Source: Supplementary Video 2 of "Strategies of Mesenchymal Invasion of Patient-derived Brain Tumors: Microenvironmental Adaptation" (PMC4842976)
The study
The authors embed tumorspheres (balls of about 10,000 cells) of GSC11, a patient-derived, CD133-positive glioblastoma stem cell line, in 3D hydrogels. They test how the surrounding matrix, in particular hyaluronic acid (HA), affects the behaviour of the tumour cells.

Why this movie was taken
It is one of a pair comparing a tumorsphere in collagen only (non-HA) with one in a collagen gel interpenetrated with HA (HA-rich). The caption does not say which is which; from the order in the text this is probably the HA-rich gel, but that is unsure. No drug treatment is mentioned for this pair. One panel, greyscale, apparently transmitted light; the cells carry GFP but no fluorescence colour is shown. The dark round object in the centre is the tumorsphere. The printed clock, apparently h:min:s, runs from 0 to 72 h over 289 frames, so about 15 min per frame. A scale bar is drawn but its length is not stated.

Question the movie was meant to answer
What do the tumorsphere and its cells do in this matrix over three days, and do any cells enter the surrounding gel, when, where and with what shape?

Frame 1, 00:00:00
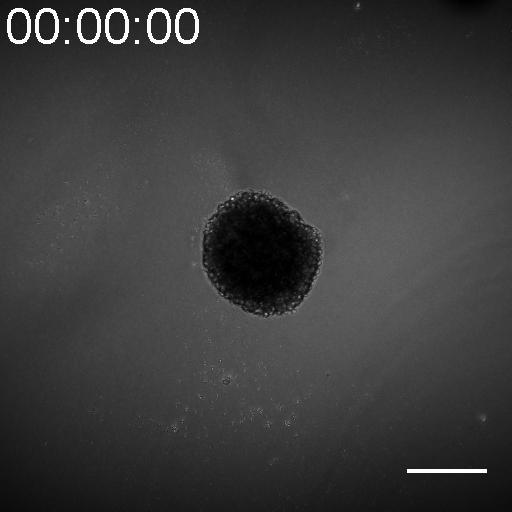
The system is a compact ball of roughly 10,000 GSC11 glioblastoma stem cells, held together by cell-cell adhesion and surrounded by a collagen gel that may also contain HA. Rim cells touch the matrix and have the best access to oxygen and nutrients, while core cells depend on diffusion; in other large spheroids this can leave the centre slow-growing or hypoxic. To leave, a rim cell must loosen its hold on its neighbours, grip collagen through integrins, or HA through CD44 or RHAMM, and then squeeze through or digest the mesh. Glioma cells in brain, which is rich in HA and poor in fibrillar collagen, often invade singly as slender cells, and the experiment asks whether the matrix supports such a switch from cohesion to invasion.

At time zero the tumorsphere is still cohesive and has not invaded. Its thick, many-layered core blocks the transmitted light, whereas individual rounded cells can be made out in the thinner rim. The margin is closed apart from a shallow notch on one shoulder, probably left from how the aggregate formed, and no cell extends a process into the gel. The scattered specks farther out are probably debris or gel irregularities, so they should not be counted as invaders.

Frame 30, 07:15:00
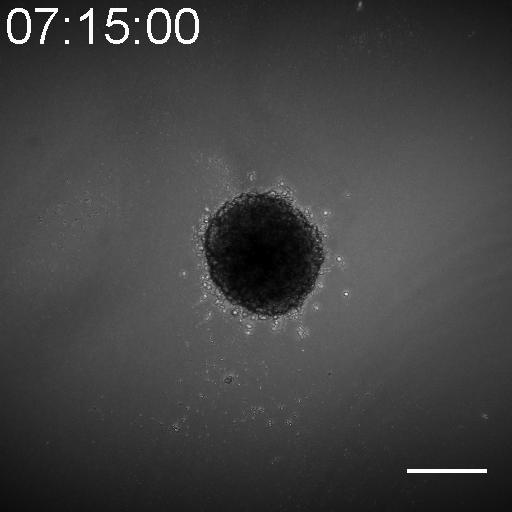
The tumorsphere first smooths its outline and then begins to invade. The shoulder notch flattens within roughly half an hour while the whole sphere shifts slightly, so a small turn or settling could hide it as easily as cell-cell adhesion and cortical tension could fill it. Rim cells start to push past the margin by about 2.5 h. A fringe surrounds much of the sphere by 3.5 to 5 h, with some thin radial extensions, and by 6 to 7 h separate cells lie up to about 0.3 sphere diameters away.

One early pioneer on the lower right flank leaves as a slender, outward-pointing cell at about 4 to 6 h, then shortens and rounds up by 7 h. Slender crawling is therefore available from the start, and some of the small, rounded, refractile escapees seen now are probably crawlers at rest, though others could be weakly adhesive, dividing or dying. Division is unlikely to explain so early a fringe, so these cells were probably already motile and needed only to grip the matrix and let go of neighbours. Its progressive spread argues against simple shedding. The core nearly keeps its size, so few cells have left.

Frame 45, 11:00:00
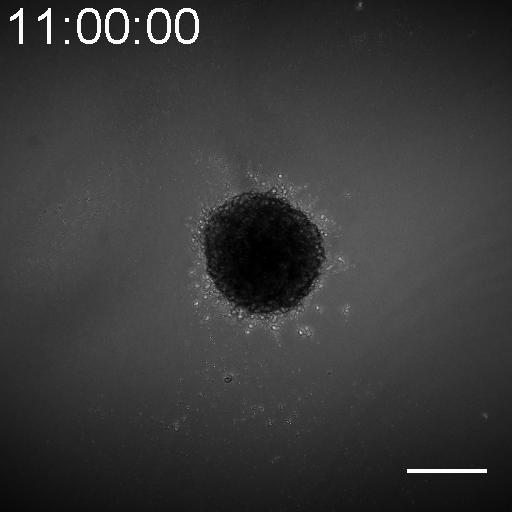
The tumorsphere keeps releasing cells, but the invading zone now fills in more than it lengthens. Between 7 h 15 min and 11 h the fringe becomes denser around most of the margin, while the outermost cells stay within about a quarter to a third of a sphere diameter. More rim cells are probably detaching behind slow pioneers that must squeeze through or remodel the mesh, although cells moving out of the focal plane could hide some advance.

The pioneer that had rounded up on the lower right flank shows how such a cell moves. From about 7:30 to 7:45 it sends out a process roughly 0.12 sphere diameters long, pointing more sideways around the sphere than outward, while its body stays put. Between about 8:45 and 9:45 the body then travels about 0.13 diameters along that line and stalls again. This fits a process that grips the mesh first and a body hauled in afterwards, and it rules out death for this round escapee. Another cell, beside the sphere, barely moves but shows a thin outward process by 11 h. Many others remain rounded, so the switch to a slender shape is partial. The core keeps its size and cohesion.

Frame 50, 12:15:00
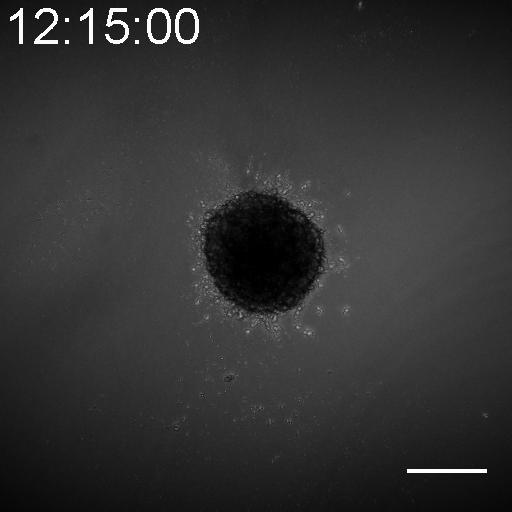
The tumorsphere is still shedding invaders one by one, but the front hardly advances: the outermost distinct cells remain about a third of a sphere diameter from the margin. What changes is the cells' own activity. Above the sphere, a small escapee becomes distinct by 11:45 and looks slightly drawn out along the radial direction by 12:15, while on the upper right flank another separate cell becomes clearer beyond the fringe. Either could have crawled there or come into focus from another depth.

Near the lower right margin, a compact, refractile cell becomes more irregular while shifting very little, and a neighbouring farther-out cell also stays put. This fits cells that repeatedly probe and grip the matrix but gain little ground, probably because mesh pores or weak traction limit them, though reshaping alone cannot prove either. The core keeps its size, so loss to the gel remains small.

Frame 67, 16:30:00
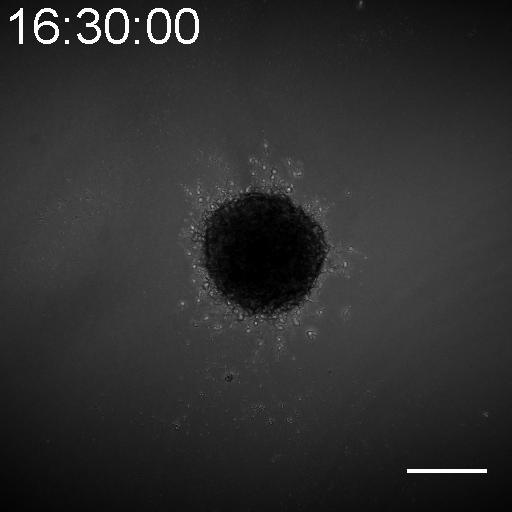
The tumorsphere's invasion regains reach, but only in some sectors. Above the sphere, escapees spread into a looser, deeper group from about 14:30, and by 16:30 the outermost distinct cell lies almost 0.4 sphere diameters from the margin. Cells below and to the left also sit farther out, so the earlier stall was not a fixed limit of the matrix.

Single cells behave differently. The separate cell on the right flank appears to travel about a fifth of a sphere diameter, more sideways around the sphere than outward, covering most of that by 14:30 and then slowing. This suggests active migration that follows local grip or pore paths rather than a purely radial push from the core. The lower right pair stays nearly in place, although its farther cell becomes fainter, perhaps by leaving focus.

Most escapees remain small and rounded, so slender invasion is still partial. The core stays cohesive and essentially the same size, with most of its cells probably retained.

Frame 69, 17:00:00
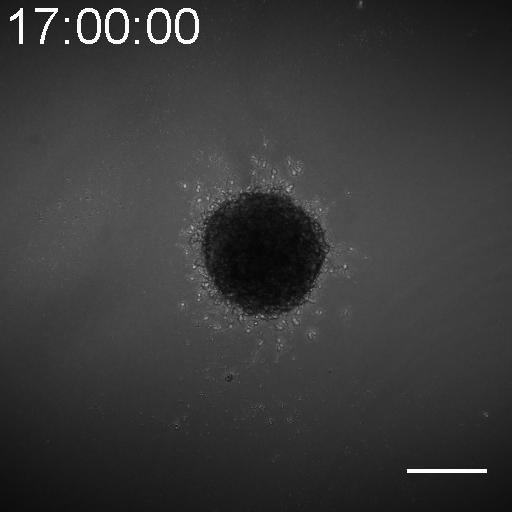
The tumorsphere's invasion barely progresses in this half hour. The outermost cell above the sphere stays about 0.4 sphere diameters from the margin, looking fainter and more streak-like, and the lower right pair holds its place. The right flank cell shifts only slightly, which fits the slowing already noted. The pioneers are probably in a slow phase of probing and gripping between advances, although half an hour is too short to tell a pause from slow crawling.

Several escapees, including one off the upper left shoulder and a cluster above the sphere, look larger or brighter by 17:00, but the focus and illumination change across the whole field, so this does not show growth, spreading or new arrivals. The paler core likewise does not mean that it is thinning: its margin stays closed and its width unchanged, so most cells are still held in the cohesive aggregate.

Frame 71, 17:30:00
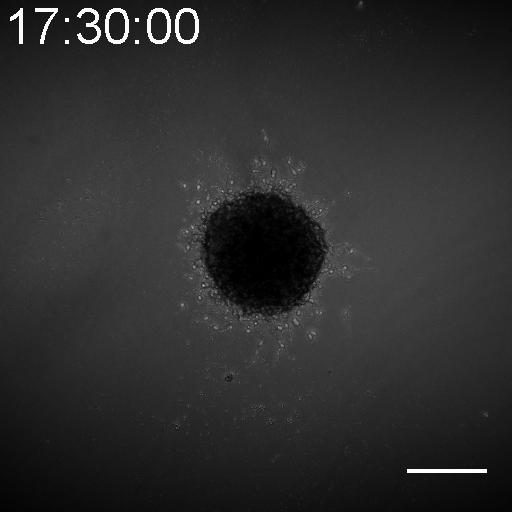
The tumorsphere's invasion continues slowly, carried by a few pioneers while most escapees hold still. The leading cell above the sphere seems to creep outward over both quarter-hours, to almost 0.45 sphere diameters from the margin, and remains narrow and roughly radial. It is probably extending and gripping ahead, then drawing its body through the mesh, which suits the slender mode of invasion, although a small focus change could exaggerate the step. On the right, a faint thin streak beyond the fringe becomes clearer, perhaps a cell process, though aligned matrix fibres would look similar.

By contrast, the separate right flank cell, the lower right pair and the rounded cells off the upper left shoulder stay essentially in place. Individual cells are thus in different phases of movement even in the same gel. The core darkens along with the whole field and keeps its width, which supports reading its earlier paling as an illumination effect, not cell loss.

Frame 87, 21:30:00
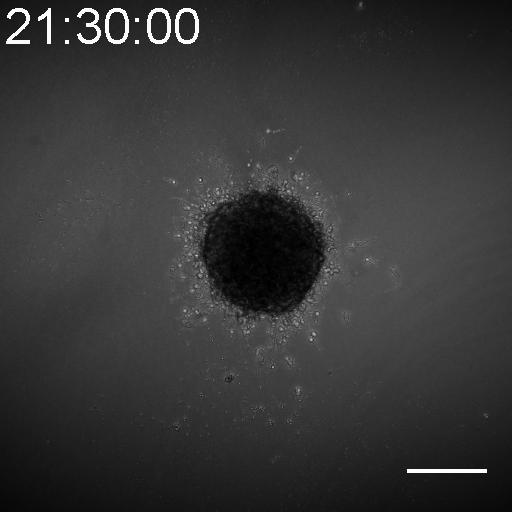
The tumorsphere's invasion deepens in several sectors, led by cells that reach out first and then move their bodies along the same line. On the right flank, the faint streak lengthens until about 18:30 to 0.6 sphere diameters from the margin. A drawn-out body then advances along it from about 19 h and arrives there by 21:00 to 21:30, so the streak was probably that cell's leading process and not a matrix fibre. Once there, the cell shows a new process that curves sideways. Other slender cells follow behind it, perhaps using a path it opened, though a shared weak route in the mesh would look the same.

The pioneer above the sphere draws its body up to where its process had ended by 18:30, then holds still and sends a thin process sideways, as if probing for a new direction of grip. Below, a slender cell separates from an elongated group and crawls from about 0.4 to 0.65 diameters between 20:30 and 21:30, with a process ahead of it.

The fringe of mostly rounded cells also thickens, probably through continued release, although focus may add to this. The core keeps its width, so the aggregate still retains most cells.

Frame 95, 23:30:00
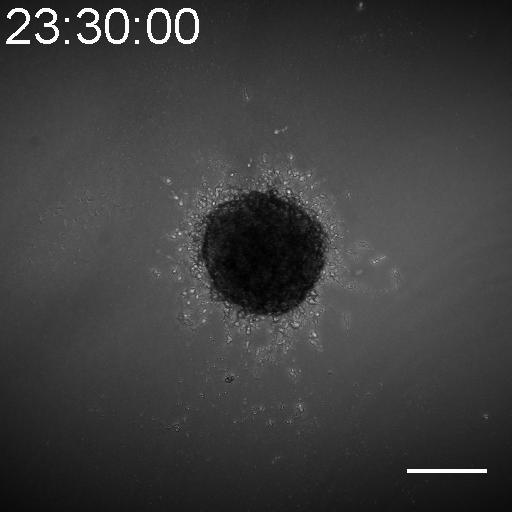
The tumorsphere's invasion now reaches about three quarters of a sphere diameter, as slender single cells move ahead of the fringe. Above the sphere, a second pioneer becomes clear from about 22:00 and crawls from about 0.5 to 0.8 diameters by 23:30, overtaking the older one. A blurred shape lay just behind the older pioneer beforehand, so the newcomer probably followed the same path at another depth. The older pioneer shifts sideways in the direction of its earlier process, which supports that process having been a grip that steered the cell. The lower leader holds still with a process extended ahead, then advances to about 0.75 diameters, so crawling, not focus alone, accounts for its reach.

On the right, the outermost cell stalls while one behind it elongates. A thin curved line appears from the margin toward this group from 22:30, with a blurred cell body at its inner end. It may be that cell's long leading process, or collagen aligned by cell traction, which could guide followers.

More fringe cells below look drawn out, so the slender switch is spreading, though many remain rounded. The core keeps its width and cohesion.

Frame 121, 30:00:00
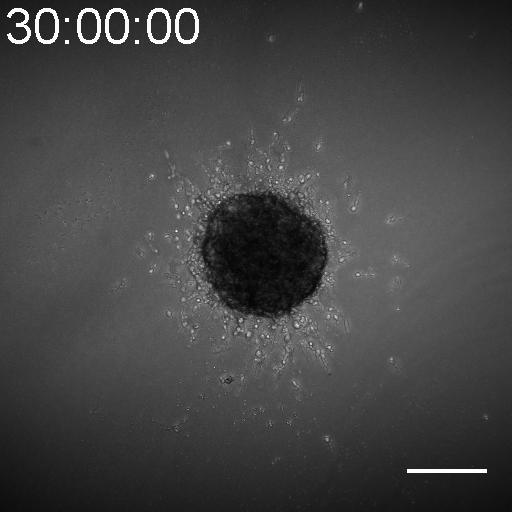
The tumorsphere now sends slender single cells more than a full sphere diameter into the gel. The second pioneer above it crawls outward almost without pause, from about 0.8 to 1.25 diameters. The lower leader gains about 0.3, reaching about 1.05, but covers most of that by 26:45 and then almost stops, so persistence varies between cells. The older pioneer turns outward again and leads another cell in file, with a thin process ahead of it.

On the right, the cell at the inner end of the thin line crawls out along it by 24:30, then turns toward the lower right and keeps going, from about 0.25 to 0.8 diameters by 30 h. The line was therefore probably its leading process and not lasting collagen alignment. Nearby, two cells from about 27:45 show a rounded body with a thin outward process, yet the bodies barely move. In brain tissue, glioma cells extend a leading process and then advance the body in jumps (PMC5293275), so these are probably between jumps. Some round escapees counted earlier may have been slender cells with unseen processes.

The fringe becomes looser and more radial. The sphere widens by about 2% in this interval and is now roughly 7% wider than at 1 h 15 min, a slow growth despite the losses.

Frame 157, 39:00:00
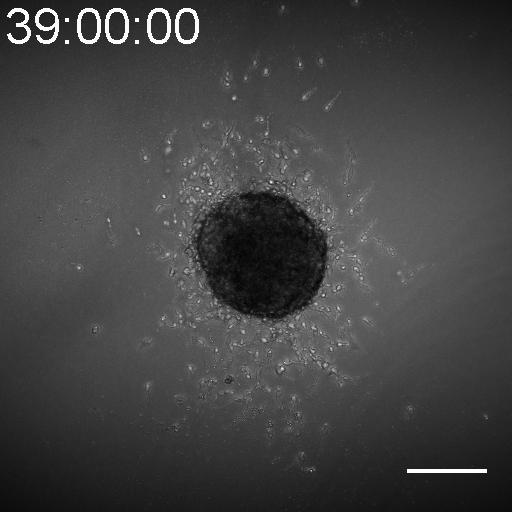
The tumorsphere's invasion becomes a broad cloud of single cells, while a few still make long runs. Above it, one cell leaves the older pioneer's group at about 31 h, at roughly 0.75 sphere diameters, overtakes the second pioneer and passes 1.4 diameters at the edge of the field by 36:30. The older pioneer instead stops near one diameter. Others fill in until about nine cells lie roughly 0.7 to 1.05 diameters out, some with a rounded body and a thin process pointing outward.

Below, the lower leader gives the clearest reach-and-haul so far: it stretches a long curved process outward by 34:15, draws its body about 0.2 diameters along it by 36 h, reaching about 1.2, and then lies sideways and stalls. On the left, two cells reach about 0.9 diameters by 39 h, and the cell that left the right flank now lies well past one diameter at lower right. Cells in the same gel thus differ widely in persistence, probably with local grip and pores.

The sphere rounds off its angular upper right shoulder and widens by about 3 to 4%, with a paler rim at upper left. Division may be replacing lost cells, or the rim may be loosening and flattening.

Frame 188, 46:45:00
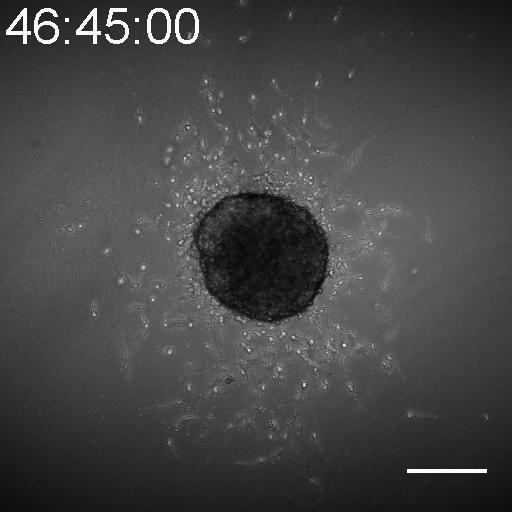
The tumorsphere's cells now invade sideways as well as outward, and more of them are slender. Above it, a cell with a thin outward process at 39 h crawls about 0.3 sphere diameters in that process's direction, reaching roughly 1.05 by 46:45. This supports the idea that the process sets the path and the soma follows. Other cells above reach the edge of the field, beyond 1.4 diameters, so the true front can no longer be measured there.

On the left, the leading cell appears to travel mostly around the sphere rather than away from it. By 46:45, long cells at lower left, below and on the right also lie across the radial direction. They are probably following local fibres or pores, though contact with a gel surface could also flatten and turn them. The lower right pioneer stalls but extends a sideways process.

The core widens by a few percent, again with a paler left rim. Growth or loosening could explain this; depletion is not evident.

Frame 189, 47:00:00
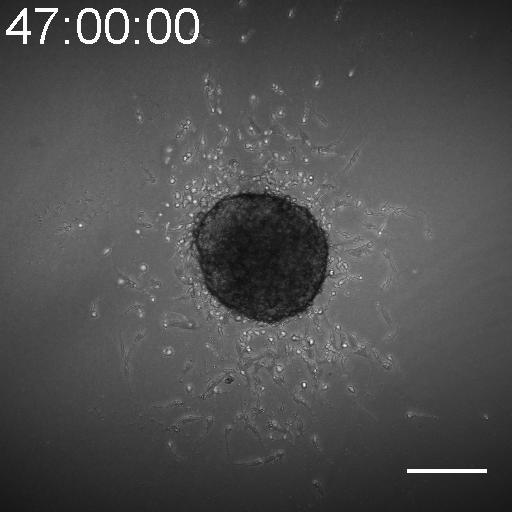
The tumorsphere's invasion does not measurably advance in this quarter-hour: the pioneers above, the leading cells on the left and the lower right pioneer with its sideways process all hold their places. What becomes clearer is how many escaped cells are already spread. Below and to the lower right of the sphere, cells that looked like bright dots or granular patches now show long bodies and tapering processes, as do several above it.

So many cells are unlikely to elongate together in 15 minutes while staying put, so a focus shift probably reveals another depth of the gel. Earlier notes counting most escapees as rounded therefore probably underestimated the slender, matrix-gripping form. Many of the long cells still lie across the radial direction, which fits guidance by local fibres or flattening along a gel surface.

The core keeps its width and closed margin, so it still holds together as an aggregate.

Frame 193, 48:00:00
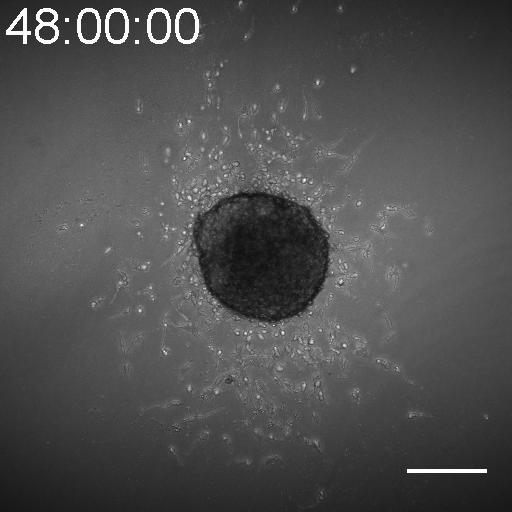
The tumorsphere's invaders advance only in small individual steps this hour, with grip and shape changing faster than position. On the lower right, a cell that was compact at 47 h lengthens, and by 47:45 to 48 h a thin process points outward to about one sphere diameter while its body shifts only slightly. This again fits a process gripping the matrix before the soma follows, though a second cell beside it could add to the length. At upper left, two cells in the outer group creep outward by less than 0.1 diameters. The far upper pioneers and the lower right leader barely move.

Below the sphere, a long cell lying across the radial direction breaks up into two short patches. It may have retracted or divided, but several neighbours also lose their outlines, so a focus change is likelier and rounding cannot be inferred.

The core keeps its width, and its paler upper left rim persists, so loosening there remains possible but depletion is not evident.

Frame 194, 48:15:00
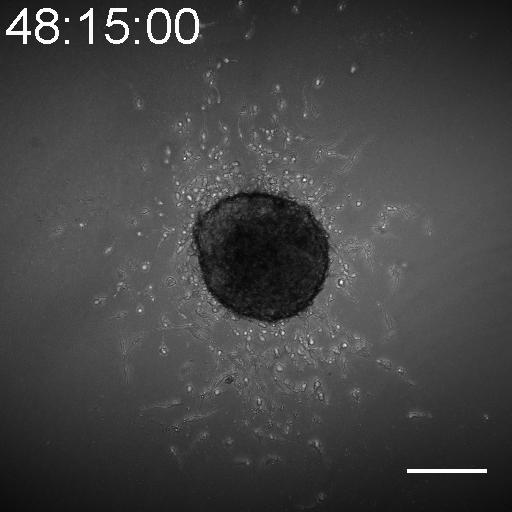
The tumorsphere's invasion shows no clear overall advance in this quarter-hour. The far upper pioneers and the lower right leader hold their places, and any individual steps are under about 0.05 sphere diameters. One cell in the upper group seems to creep outward with a short process ahead of it, and the compact cell on the lower right shifts slightly along the line of the process seen earlier. Both fit the soma following a gripping process, but steps this small need later frames to confirm them.

Beside the left margin, a cell that looked like separate bright dots now shows a branched outline with a thin process, probably probing the matrix. Long thin shapes at lower left also become clearer while the outermost left cell blurs, so focus has shifted and new extension cannot be assumed. These shapes do suggest that slender cells extend into the late-invading left side too.

The core keeps its width and cohesion.

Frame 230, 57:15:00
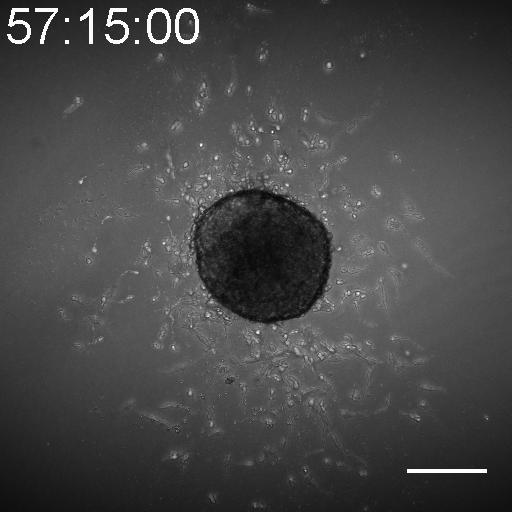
The tumorsphere's invasion keeps widening, carried by single cells that turn as well as advance. At upper left, a rounded cell about one sphere diameter out already points a faint process outward at 48:15, and its body creeps along that line from about 49 h. By 50:15 it sends a new process sideways, its body follows that turn, and by 57:15 it lies about 1.3 diameters out with a drawn-out shape. Each change of course was preceded by a process in the new direction, so the process probably sets the path. Specks in the gel keep their places, so this is crawling rather than drift or bulk dragging of the gel. Such turns suggest local grip and pores steer the cell more than any purely radial cue.

The lower left group reaches about one diameter, and long bodies and processes become prominent below and on the right, so slender invasion is now widespread. Small clusters of rounded cells above may be dividing or simply meeting.

The fringe above and to the right thins, probably because cells disperse faster than the rim releases them, although focus may contribute. The sphere rounds its left shoulder and enlarges by about 2%, so it is not shrinking as cells leave.

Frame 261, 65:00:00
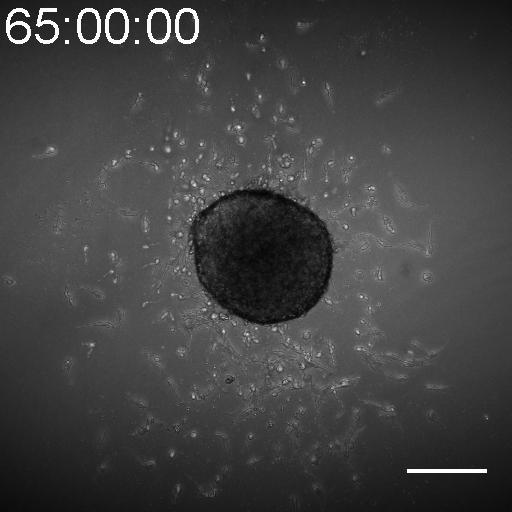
The tumorsphere's invaders now spend much of their effort redistributing within the gel: some circle the sphere, some move outward and at least one turns back. The upper left pioneer crawls steadily, about 0.4 sphere diameters in under eight hours, yet stays about 1.2 to 1.3 diameters out, because it travels around the sphere. A long cell at upper right appears to move outward from about 0.7 to more than 0.9 diameters, slowing after 62:30. By contrast, a small rounded cell on the left crawls inward from about 0.95 to 0.7 diameters and joins other cells. Gel specks hold their places, so cells are crawling independently, probably along local fibres or pores, and no outward cue holds all of them.

On the right, cells display long, angled processes that suggest probing in several directions, while a long lower right cell hardly advances. At upper left, several cells, including the returning one, form a curved file, perhaps sharing one path.

The gel beside the right and lower right margin becomes sparser, which suggests dispersal now outpaces release there, while rounded cells still crowd the upper left margin. The sphere widens by about 2% with its margin closed, so division may be offsetting losses, although flattening could also explain it.

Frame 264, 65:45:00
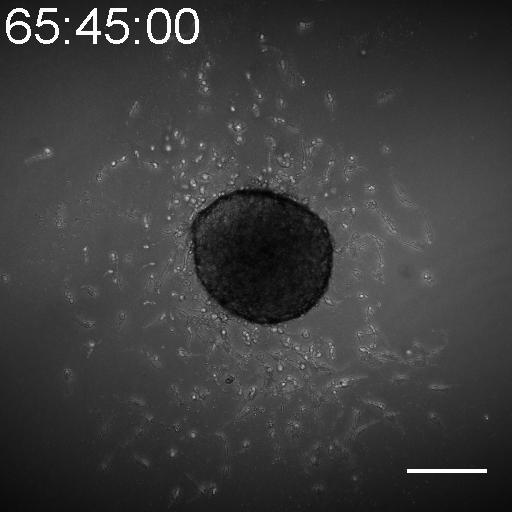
The tumorsphere's invaders change shape and direction more than they gain distance, showing separate steps of slender-cell crawling. The upper left pioneer lengthens its outward process by about 0.05 sphere diameters while its body shifts only half as far, consistent with gripping first and hauling the soma later. On the right flank, a rounded body appears to move about 0.1 diameters along its earlier process and becomes elongated, probably the hauling step. At lower left, a long cell shortens as its sphere-facing end draws outward while its outer end holds, suggesting rear retraction, although focus changes could shorten neighbours too.

In the curved upper left file, one cell backs away from the leader, so a shared path does not impose one direction. The outermost left cell slips toward the field edge, so the front there will soon be unmeasurable. The sphere keeps its width and closed margin.

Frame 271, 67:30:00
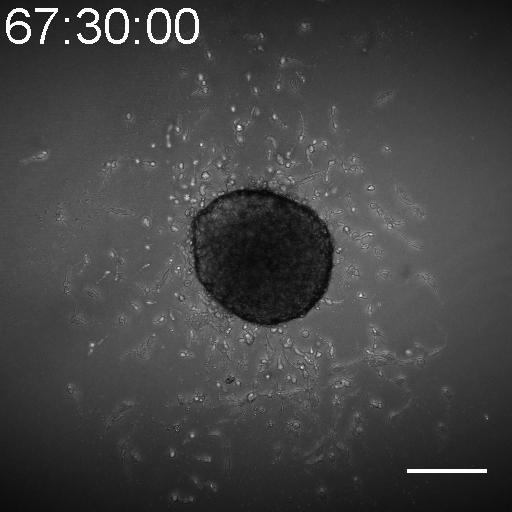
The tumorsphere's invaders keep extending processes and reorienting, with little further outward gain. Just below the sphere, several compact cells become teardrop-shaped between about 66:15 and 67:30, with thin processes reaching back toward the margin. These may be trailing tails, as cells haul their bodies outward, or new leading processes pointing inward. Bodies barely shift, so direction is unresolved, and focus may add to their clarity.

Above the upper right margin, a straight process roughly 0.3 sphere diameters long becomes visible beside an escaped cell, probably a long-range grip on the matrix, although an aligned fibre could look similar. The upper left pioneer's body creeps outward by about 0.04 diameters, supporting the idea that the soma follows its process. Nearby, a long cell shortens and rounds; it may be retracting or preparing to divide, but no daughters are visible.

The curved file now forms two small groups, so its shared arrangement was transient. The outermost left cell is no longer visible. The sphere keeps its width and closed margin.

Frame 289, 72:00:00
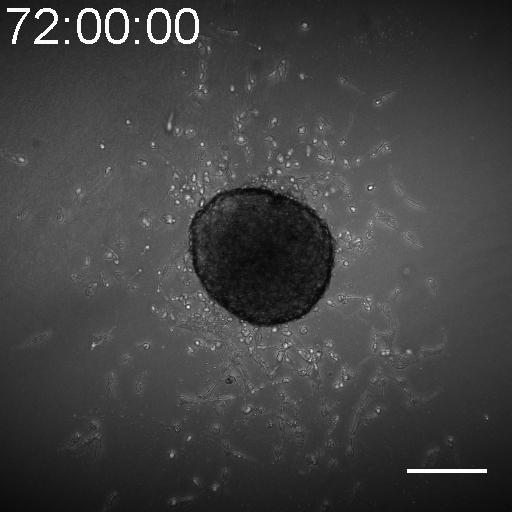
By 72 h the tumorsphere is still cohesive and probably still feeds single cells into a broad cloud, reaching at least 1.3 sphere diameters in places where the field allows measurement. The upper left pioneer moves its body about 0.15 diameters along its earlier outward process, then shows another process ahead, clear support for a cycle of gripping, hauling and reaching again.

At the lower right margin, a cell lengthens an outward process from 67:30 until by about 68:30 it spans roughly a quarter of a diameter and meets an already escaped cell. From about 69:45 a cell body appears partway along it, so that sparse sector has probably not stopped releasing cells, although the body could also have come into focus. Compact cells also gather beside the right margin, perhaps by release, retraction or division. The straight process above the upper right margin is gone, favouring a transient cell extension over a fibre, unless focus hides it. Below, the teardrop cells become a branched cluster, leaving their direction unresolved.

The sphere widens by only about 1%, so division may still be replacing losses. Whether HA promotes this invasion needs the paired movie.

